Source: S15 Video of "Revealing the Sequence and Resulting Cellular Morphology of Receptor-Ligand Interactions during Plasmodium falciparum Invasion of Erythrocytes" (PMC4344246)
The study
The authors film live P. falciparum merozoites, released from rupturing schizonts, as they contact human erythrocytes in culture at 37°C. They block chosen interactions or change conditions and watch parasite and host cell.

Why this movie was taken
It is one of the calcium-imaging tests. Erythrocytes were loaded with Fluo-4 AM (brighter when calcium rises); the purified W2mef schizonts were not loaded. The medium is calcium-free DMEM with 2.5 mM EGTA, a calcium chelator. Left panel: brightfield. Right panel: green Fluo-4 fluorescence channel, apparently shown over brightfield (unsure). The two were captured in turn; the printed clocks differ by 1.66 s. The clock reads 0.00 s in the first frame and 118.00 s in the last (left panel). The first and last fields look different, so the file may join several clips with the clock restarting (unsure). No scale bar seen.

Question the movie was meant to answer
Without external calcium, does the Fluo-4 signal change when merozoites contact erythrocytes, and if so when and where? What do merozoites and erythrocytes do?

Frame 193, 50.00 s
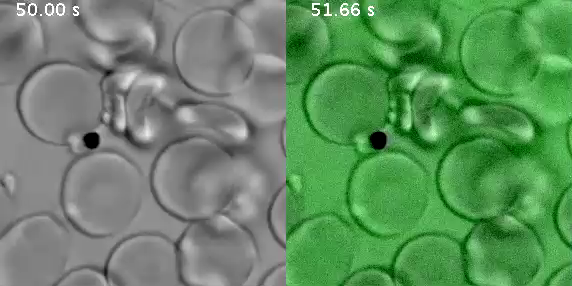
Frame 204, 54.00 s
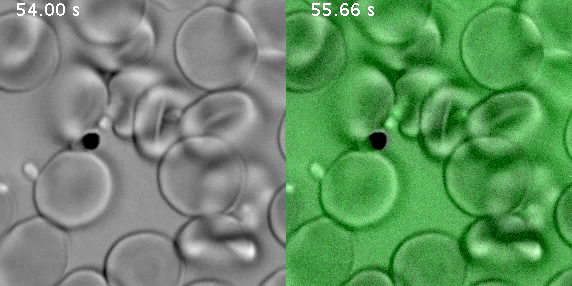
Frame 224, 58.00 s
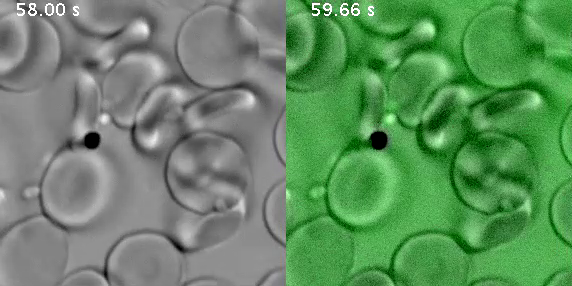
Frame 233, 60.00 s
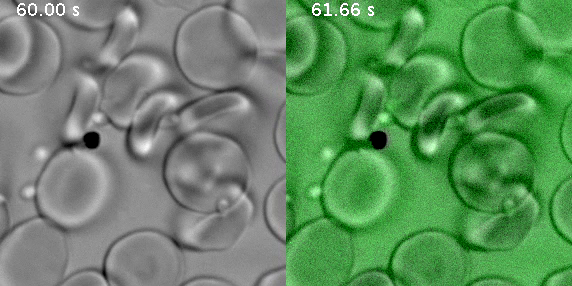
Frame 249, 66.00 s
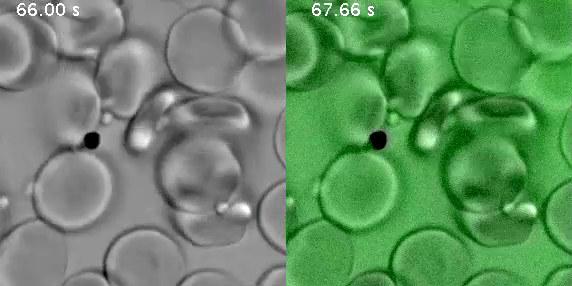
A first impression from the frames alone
Weak focal Fluo-4 excess lasts about 20 s at a merozoite-like contact in EGTA medium. Small points at this contact look stronger in the Fluo-4 channel than their brightfield brightness predicts, from about 53.66 to 75.66 s. At 61.66 s one lies at the rear cell's edge with no equally bright brightfield match. Neither host brightens as a whole. If real, the signal does not need calcium from the medium and could come from parasite stores or dye reaching the apex (inference). Parasite fluorescence, brighter medium in a narrow gap, or movement during the 1.66 s offset are alternatives.

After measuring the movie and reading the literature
Faint green spot where parasite touches cell
In one film made without outside calcium, where the authors report no calcium signals, a faint green spot strengthens for about 24 seconds at one place where a parasite-like body touches a folded red blood cell, but the film cannot show that it is calcium.

The calcium reading could not be tested: there is one event, no raw Fluo-4 channel, no merozoite label, no unloaded-cell control and no second Fluo-4 EGTA movie. One available check also counts against it, below.

In calcium medium, a Fluo-4 spot often marks the point where merozoite and erythrocyte meet. In EGTA the authors report none in 127 contacts. The first reader saw a faint one in the example movie.

The right panel is brightfield with green added. Separating the two exposes a trap. Green excess clings to dark edges and gaps, following the brightfield in the overlay (-0.63) rather than the one nearest in time (-0.10). Ninety-nine percent of 205 strong peaks elsewhere lie in such places. In raw data the reader's refuting condition is met.

After correcting for brightfield and texture, something remains. Over 13 time points, about 42 to 68 s, the contact is the strongest green place in the frame at 11 and second at 2. Four analysis settings give 10 to 13, and no equal-sized region away from it matches that run. At onset it lies on the fold of the deformed rear erythrocyte, then at its edge beside a bright merozoite-like body. Twelve other body positions do not show it (z 0.3 to 3.9). The timing is earlier than reported, and the tail to 75.66 s is not supported.

The contrary measurements matter. This window was chosen after seeing the data. The same crowded place is strongest at 5 of 20 earlier and 10 of 26 later time points, including the last six, when green lies largely in a dark gap and reaches z 6.8. Only seven of the 13 event points exceed that. Calcium-medium movies show far stronger spots, though display scaling differs.

So what is seen is a weak transient rise at one contact above an already raised background. Its cause is untested. Medium or optics in a changing junction is my leading explanation (55%). Parasite or debris fluorescence (25%) and true Fluo-4 signal (20%) remain. Merozoites can raise cytosolic calcium in EGTA buffer, and the source paper proposes rhoptry calcium, so a parasite source is possible but is an inference. The paper's EGTA figures and table show no Fluo-4 trace that could settle it. Raw data, simultaneous channels and unloaded erythrocytes would.

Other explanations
1. Medium or optics at a narrow junction, with overlay crosstalk (about 55%). For: body-free dark gaps give equal raw excess; contact raised before and after the event and strongest in the frame at 10 of 26 later points; raw excess returns at 98 s. Against: during frames 165-173 and 203-248 most contact peaks sit on neutral or bright BF, and the corrected signal exceeds every other box.

2. Crosstalk alone. For: same-pair BF correlation -0.63. Against: survives correction by either BF panel and luma analysis at most points (z 5.2-11.1; exceeded by one place elsewhere at frame 233; the 165 and 173 maxima lie at the search-box edge).

3. Parasite fluorescence, leaked dye or debris (about 25%). Against parasite autofluorescence: 12 other body positions reach only z 0.3-3.9, though the brightest clip and some positions may be blurred or edge features. One brighter body or debris is not excluded.

4. Movement in the 1.66 s offset. Against: green matches the same-pair, not the next, BF. Single points may still be displaced.

5. Noise or compression. Against: smooth-medium controls 97th percentile 4.6, maximum 10.5 counts; 13 successive points.

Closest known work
Nearest: PMC4344246 (opened, source): Fluo-4 puncta at the merozoite-erythrocyte junction, 112 in 248 invasions, in calcium medium; reported absent in EGTA. Left as new: only one weak, unexplained focal excess in its EGTA example.
PMC2816683 (opened, passages): Fluo-4 loaded into merozoites; cytosolic calcium rises in low potassium with EGTA, implicating internal stores. Supports a parasite source in principle; dye is in the parasite, not the erythrocyte.
PMC9712106 (opened, methods passages): Fluo-4-loaded erythrocytes with simultaneous channels; no EGTA passage returned.
PMC5309799 (opened, one passage): cites the source conclusion only.
PMC5349848 (not opened, abstract): Rh5/CyRPA/Ripr and a merozoite-erythrocyte pore.

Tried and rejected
Raw G-R ranking: dark gaps score as high. Medium-relative peak in fixed boxes: positive before (24 s) and after (98 s) too. Automatic left-blob control: +8 to +12 in some free bodies with a distant medium reference; with a local reference the 12 positions gave -15.9 to +2.1. The contact body itself, measured the same way, is mixed: -0.8 to +15.1 at frames 203-248, -25.5 to +0.8 later, several later points landing on cell tips. Movement via next BF: weaker match. Chain-length ranking: fixed crowded geometry makes long chains, one contact chain runs frames 105-300 and another 216-443, so it does not support a sharp event. My earlier count of 4 of 20 later time points left out frames 413-450, where the contact is strongest at 6 of 6; the full count is 10 of 26. Absolute comparison with S11, S13, S14: display scaling differs.

